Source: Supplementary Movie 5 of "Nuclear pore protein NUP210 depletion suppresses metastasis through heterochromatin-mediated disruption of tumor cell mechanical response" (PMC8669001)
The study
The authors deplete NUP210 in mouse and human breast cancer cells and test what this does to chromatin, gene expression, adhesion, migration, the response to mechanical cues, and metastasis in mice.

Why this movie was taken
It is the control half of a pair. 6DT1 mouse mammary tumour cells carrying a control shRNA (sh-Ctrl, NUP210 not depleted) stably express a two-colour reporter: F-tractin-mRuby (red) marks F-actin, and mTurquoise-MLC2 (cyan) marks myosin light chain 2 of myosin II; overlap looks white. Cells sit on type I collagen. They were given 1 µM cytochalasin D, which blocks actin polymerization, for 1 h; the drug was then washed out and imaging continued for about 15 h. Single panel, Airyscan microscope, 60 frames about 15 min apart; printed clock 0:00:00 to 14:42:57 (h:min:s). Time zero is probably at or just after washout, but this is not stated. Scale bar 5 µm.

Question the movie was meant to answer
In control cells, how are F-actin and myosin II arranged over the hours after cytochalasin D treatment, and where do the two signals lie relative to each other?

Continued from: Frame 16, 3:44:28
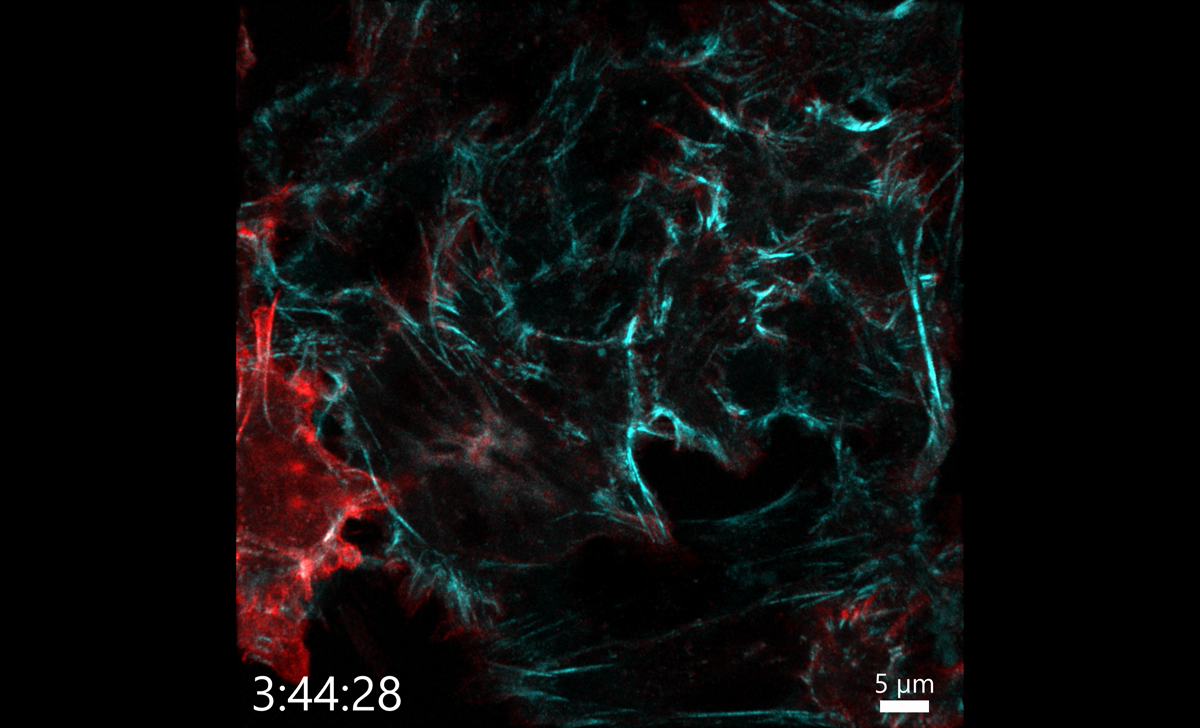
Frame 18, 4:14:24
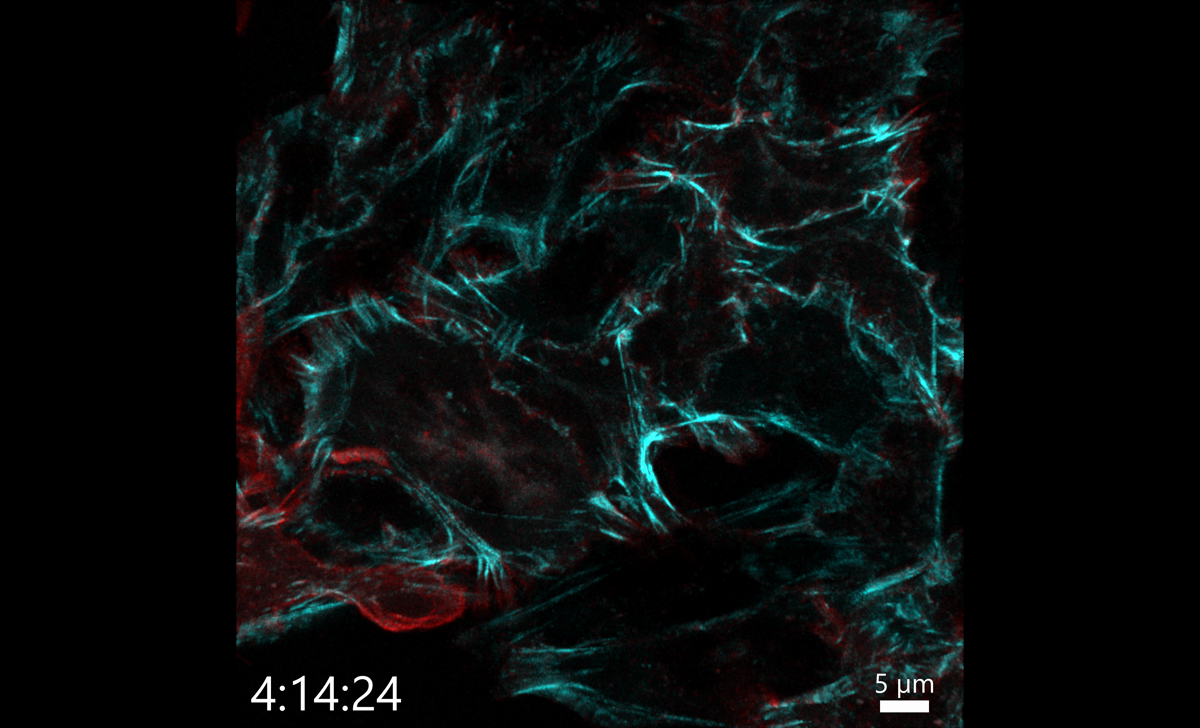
The strongly F-tractin-labelled cell goes from pushing to pulling. By 3:59 its arm has drawn into a taut bundle where F-actin and MLC2 overlap, and its lower lobes have pulled back while a neighbour's MLC2-rich fringe spreads across. By 4:14 the arm is gone from the central cell's flank and the cell lies stretched below, with an MLC2 cable near its lower edge and a rounded lobe rimmed by F-actin with little MLC2, possibly a bleb or ruffle. Contraction probably outpulled its new adhesions, so that contact was brief.

A dark oval opens there, either bare collagen or a very thin cell. F-actin bands its upper border, while the foot beside it tightens into parallel MLC2 bundles splaying into F-actin-rich tips, suggesting renewed load.

At the lower gap, MLC2 consolidates into a thick arc with the F-actin fringe projecting past it, and the gap shrinks by about a quarter, from roughly 100 to 75 µm², mainly by flattening. Rim tension and crawling could both contribute. The central star fades into diffuse F-actin, so that node was transient too.

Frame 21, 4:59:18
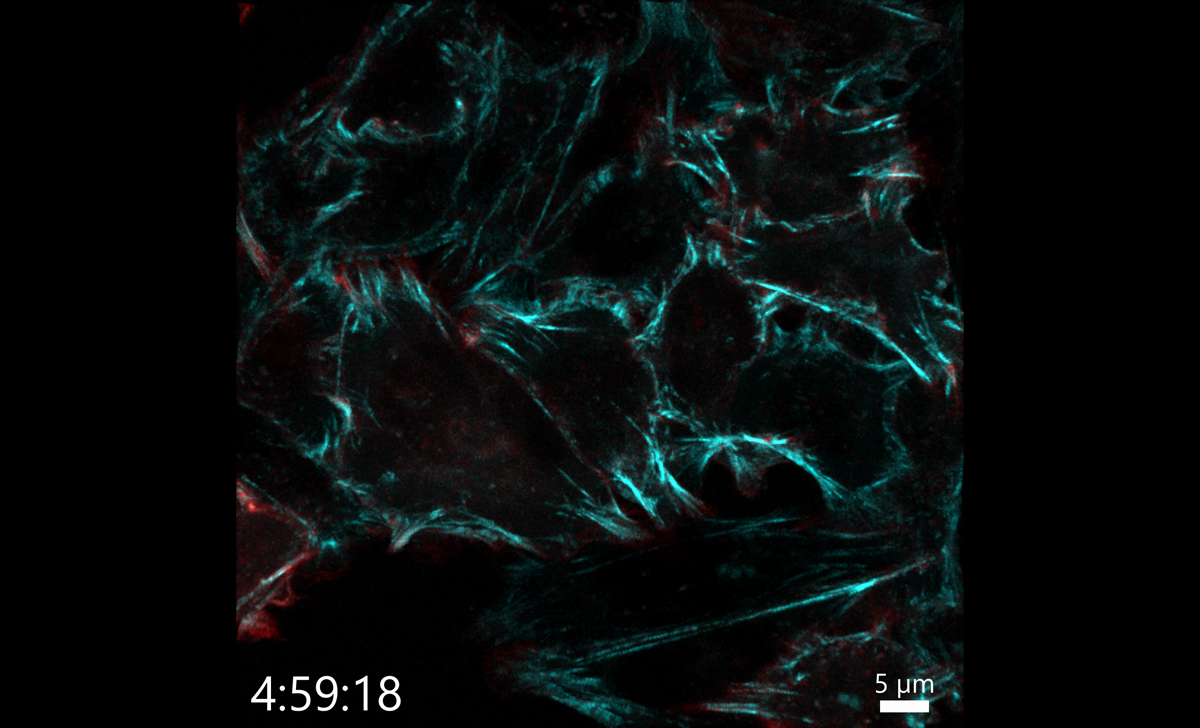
The strongly F-tractin-labelled cell runs a full protrude-then-retract cycle, again placing the two proteins in separate zones. By 4:29 it has gathered F-actin and MLC2 into a thick bundle along its lower edge; by 4:44 a broad F-actin fan with little MLC2 spreads beyond the bundle's end. Fifteen minutes later the fan is gone and the cell's tip has withdrawn more than 10 µm, leaving a crumpled F-actin margin. The bundle probably overpowered weak new adhesions.

The central cell's foot disappears into a continuous lower margin, where an MLC2/F-actin arc thickens beside the cleared ground. Its upper border carries one long MLC2 cable along a brief opening at 4:44; as that closes, short bundles meet the border at steep angles, perhaps pulling on cell–cell junctions.

The lower gap narrows from about 18 to 12 µm, mostly between 4:29 and 4:44, while its F-actin tongue extends, shrinks and regrows. The slow shrinkage has therefore sped up under the same arc, apparently with the flanking cells moving in rather than the tongue alone.

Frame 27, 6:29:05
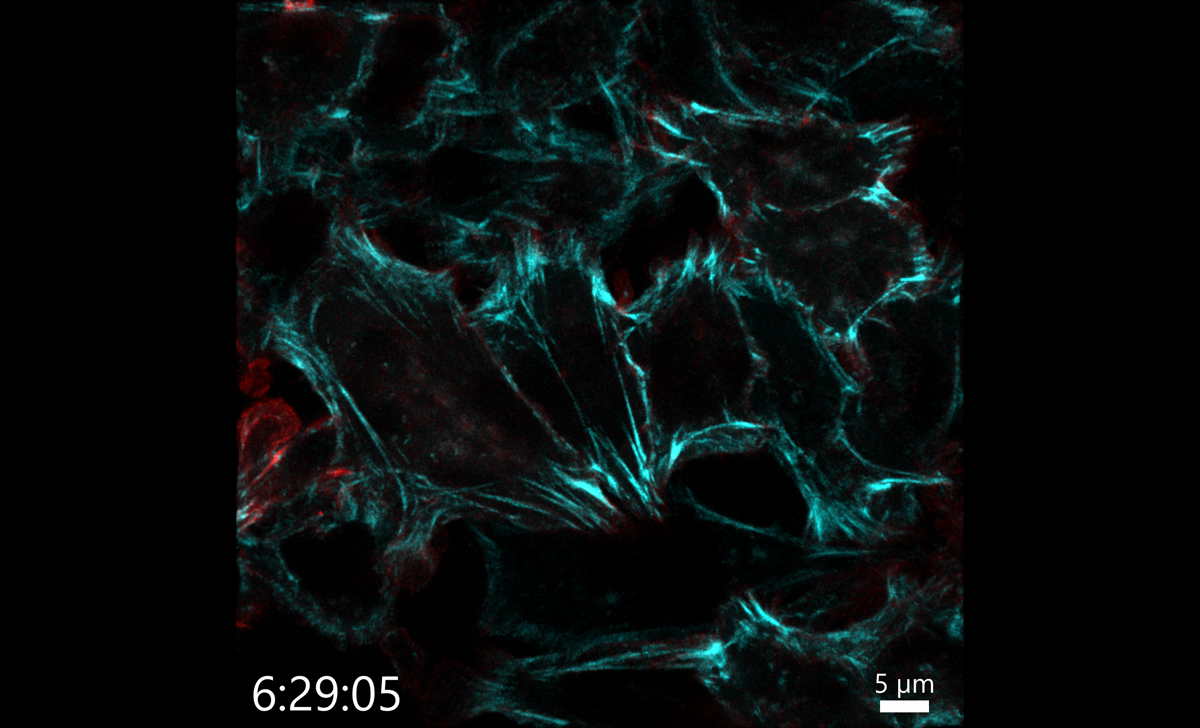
Gaps in the sheet now open and then partly close again beneath long MLC2 cables. At the lower gap the F-actin tongue dwindles to a spike and disappears by 5:59, while its rim becomes a smooth MLC2/F-actin arch ending in a splayed foot. The gap doubles in area by 5:44, widening from about 12 to 17 µm, then falls back to roughly 12 µm by 6:29 under the same arch. The arch probably pulls against anchored ends throughout, so whether the gap grows or shrinks may depend on how those ends and the flanking cells move.

The central cell and its right-hand neighbour align long MLC2 bundles towards shared lower attachments, with short bundles meeting their upper borders. Dark spaces open along those borders, the left-hand one by 5:29 and the right-hand one by 5:44, probably where tension outpaces cell–cell adhesion, though very thin cells could look similar.

The right-hand diagonal cable fades after 5:44 as scalloped, MLC2-lined borders form, suggesting redistributed load. The strongly F-tractin-labelled cell spreads again by 5:29, retracts by 5:44, and shows rounded F-actin-rich lobes with little MLC2 at 6:29, possibly blebs.

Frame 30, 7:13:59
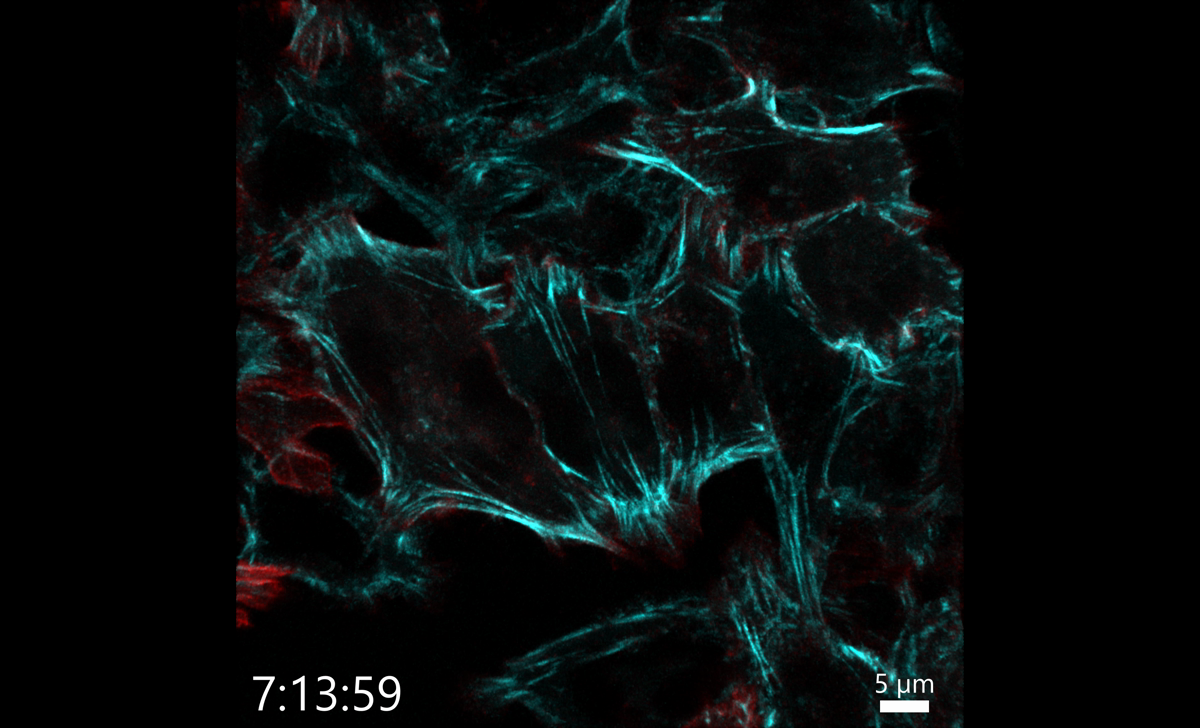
A weakly labelled cell bordering the group from below lets go, and its neighbours meet the new free edge with both contraction and protrusion. Its broad MLC2 outline shrinks to a faint ring about 10 µm across by 6:59 and is absent at 7:13, leaving the lower gap open to the cleared ground. Mitotic rounding out of the focal plane is likely; detachment is possible.

The central cell builds a long cable of MLC2 and F-actin along its lower margin. Beside it, the converging bundles broaden into a transverse MLC2 band with an F-actin fringe beyond, fitting assembly at the front and myosin gathering behind. A lower cell sends an F-actin-tipped fan into the gap, while the splayed foot on the gap's right side becomes long parallel bundles, probably under tension.

Above, an MLC2-rich neighbour largely covers the right-hand space by 7:13, so that opening was temporary; the left-hand one persists. The strongly F-tractin-labelled cell bundles, retracts, then spreads again.

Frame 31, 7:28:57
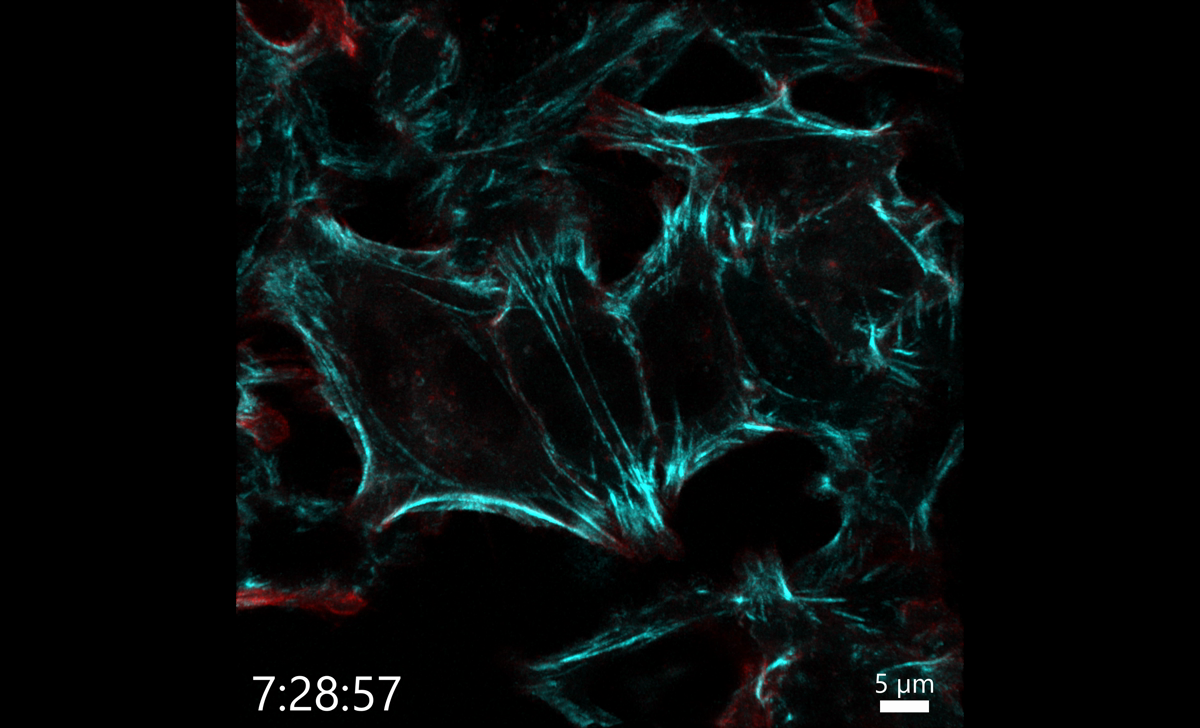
Free edges round out and bundles collect onto fewer attachments, as if contraction were outrunning anchorage, though force is not measured here. On the lower gap's right side, the long parallel bundles disappear within 15 minutes. The gap there widens from roughly 7 to 17 µm and takes on a curved, MLC2-lined rim, probably because an adhesion slipped or that cell retracted. The lower cell's F-actin-rich fan also shrinks to a compact, MLC2-rich tuft.

The transverse MLC2 band beside the central cell narrows into one converging foot with an F-actin tip, and the adjoining cable becomes a smoother, brighter arc. Load has probably been gathered onto this foot.

Above, the neighbour covering the right-hand space withdraws, reopening a hole about 10 µm wide, so that cover was brief. Short MLC2 bundles line its rim, with a small F-actin fringe. The beaded borders below largely hold, suggesting that cell–cell contacts there withstand the pull. To the right, a scalloped MLC2 border gives way to a compact star.

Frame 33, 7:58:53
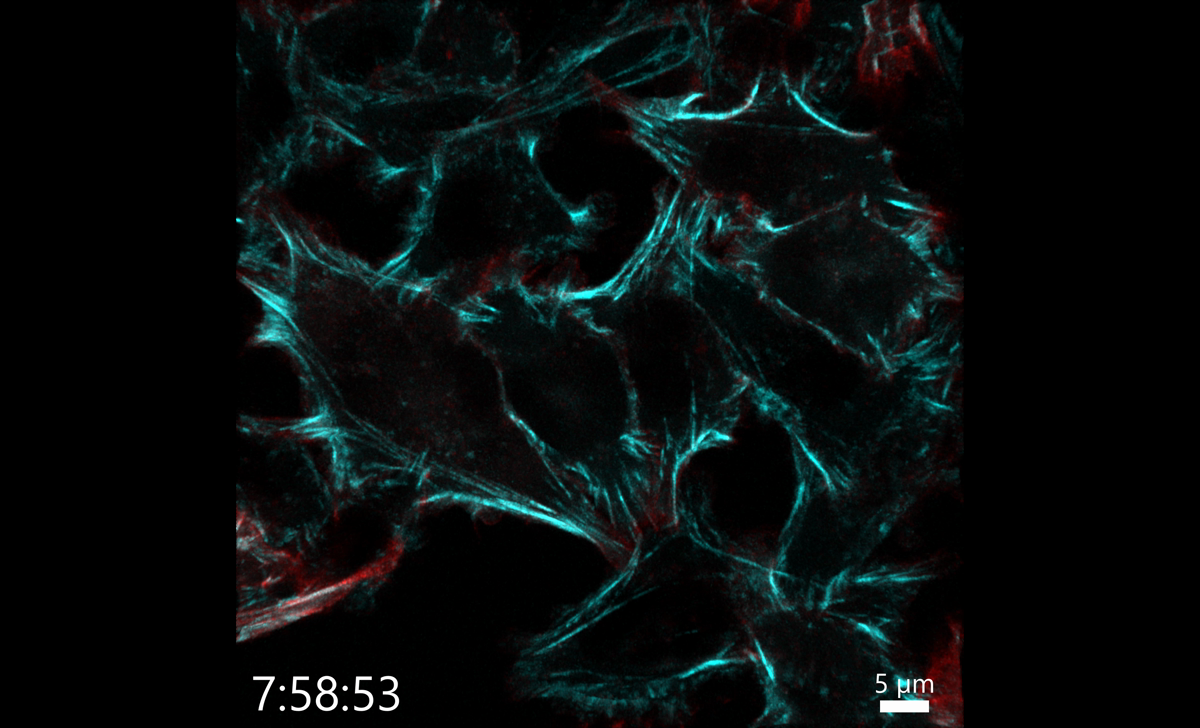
Neighbours make contact and MLC2 bundles shift from single free edges towards shared corners, so tension is probably being handed over too. By 7:58 the lower cell meets the converging foot, with its MLC2 cable ending there, sealing the lower gap off from the cleared ground. The gap narrows from about 17 to 12 µm, all of it before 7:43. Meanwhile the long bundles running from the upper border to the foot thin to one strand, then vanish, leaving short bundles at the base. The new neighbour may now share the load, so the gathering onto this foot was brief.

The central cell's smooth lower arc splits into strands; by 7:58 these extend towards a node where the left neighbour's bundles converge, suggesting mechanical coupling. The strongly F-tractin-labelled cell pushes out an F-actin-rich lobe, then bundles F-actin and MLC2 behind its advancing tip.

Above, the hole enlarges. MLC2 bundles along its lower right rim align into a long cable, while F-actin-rich ruffles with little MLC2 emerge beside it, so contraction and protrusion again occupy separate stretches of edge.

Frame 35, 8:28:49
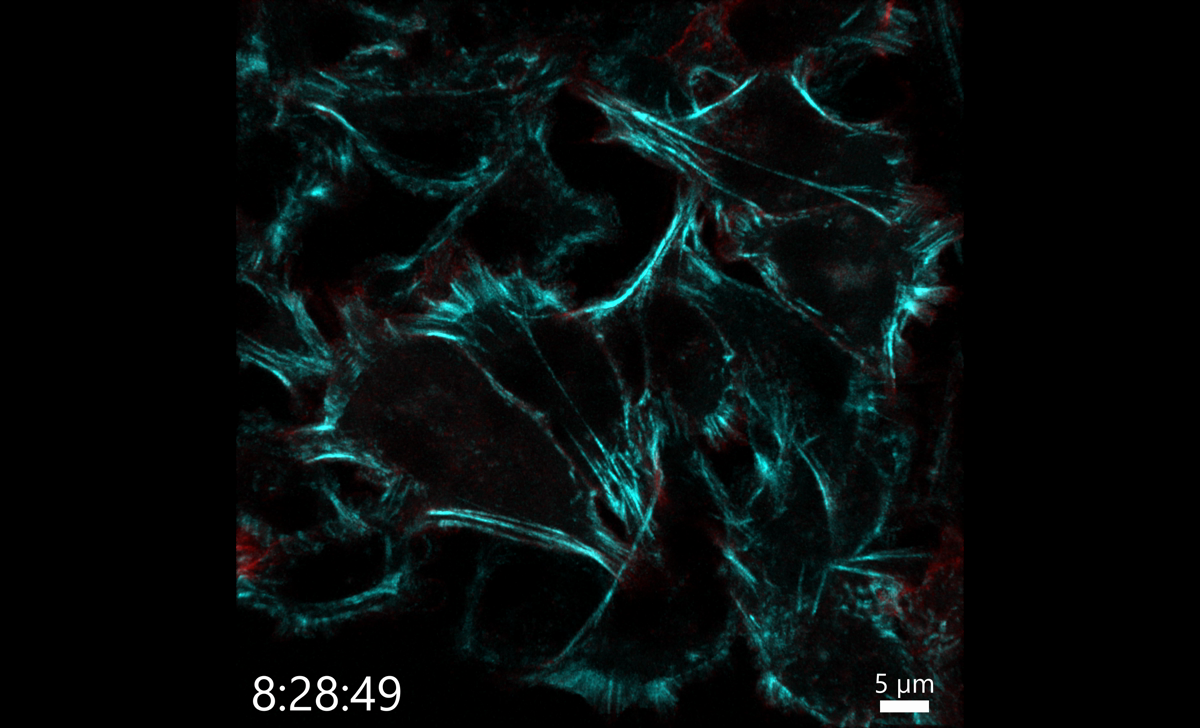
The sheet seals its lower gap while tension moves among cables and junctions. The gap narrows from about 12 to 9 µm by 8:13; by 8:28 a broad MLC2 mesh with a star-shaped node leaves only small dark slits. Its rim loosens rather than tightening, favouring spreading neighbours over a purse string.

At the upper hole, rim bundles condense into one cable ending in a bright MLC2 node, and the adjoining cell–cell border brightens and straightens. By 8:28 the node is gone and the border beaded, suggesting a brief pull on the junction. Beside it, short MLC2 bundles fan out behind an F-actin fringe, while bundles at the central foot lengthen.

The lower arc's strands towards the left node disappear, so the coupling I suggested was short-lived.

In the cleared ground, a faint 10 µm MLC2 ring becomes a wider outline, probably a rounded cell respreading, possibly the one lost at 7:13. The strongly F-tractin-labelled cell largely withdraws.

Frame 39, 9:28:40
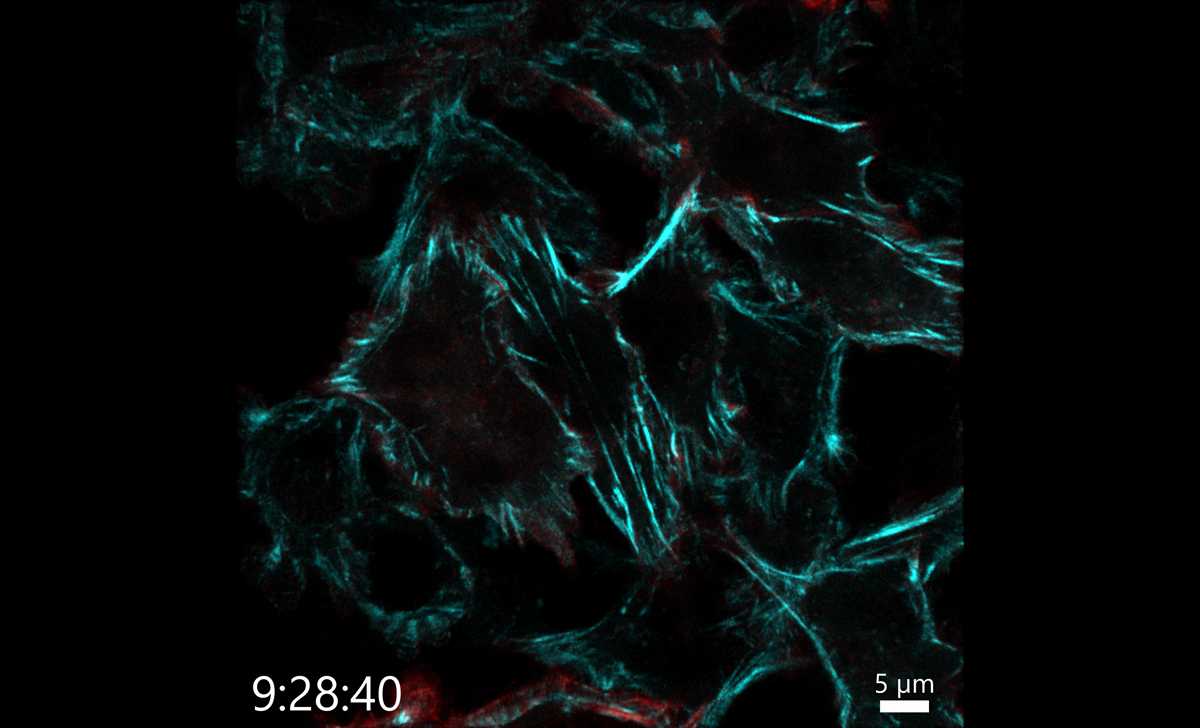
The central cell swaps one smooth MLC2 edge cable for many short bundles, probably many small pulling sites. Its lower double cable thins by 8:43 and is replaced by 8:58 with short MLC2 ribs set steeply to a scalloped edge; by 9:28 an F-actin-rich lobe projects from its lower corner. Its left margin does the same as the left neighbour draws away. Loss of anchorage probably released the cable and let actin assembly push out, with myosin ribs pulling on new adhesions.

In the adjoining cell, bundles reconnect the upper border to the foot, thickening into a parallel array by 9:13. At the upper hole, loose strands join into one arc, then leave a short, bright cable, suggesting tension concentrated at one junction.

The lower gap reopened to about 7 µm at 8:43, then all but filled by 9:13, so its seal was not yet stable. To the right, a wider opening grows behind retreating cells bordered by MLC2 cables. A strongly F-tractin-labelled cell enters below by 9:13, then gathers into a band.

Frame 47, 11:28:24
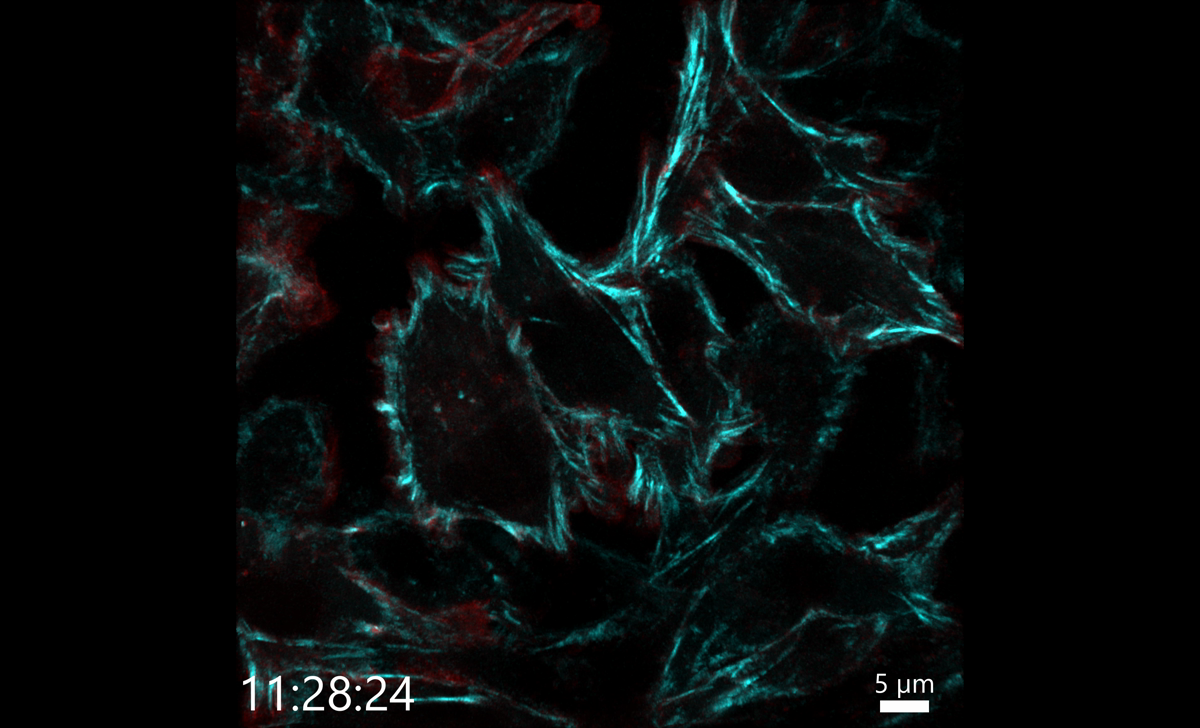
The upper hole opens into a long channel as the group parts, and the cell on its right side builds a load-bearing cable along the new free edge. Its short junctional cable splays into a fan of MLC2 bundles by 10:13, tightens into an arc by 10:28, and by 11:13 gives way to thick, multi-stranded MLC2/F-actin bundles running along the channel. These converge on the same junction, which holds, so tension is probably passing between cells there.

The adjoining cell loses the other end of its load path: its parallel array thins to a single strand by 10:43 and is gone by 11:13, as its foot shortens into MLC2 tufts behind an F-actin fringe.

The central cell shows that the switch to ribs I described was reversible. Smooth cables line its flanks by 10:43, then its left corner withdraws roughly 5 µm and short MLC2 ribs return by 11:28, probably because anchorage there was lost.

Below, a strongly F-tractin-labelled cell crawls in by 10:28, but its corner contact is brief.

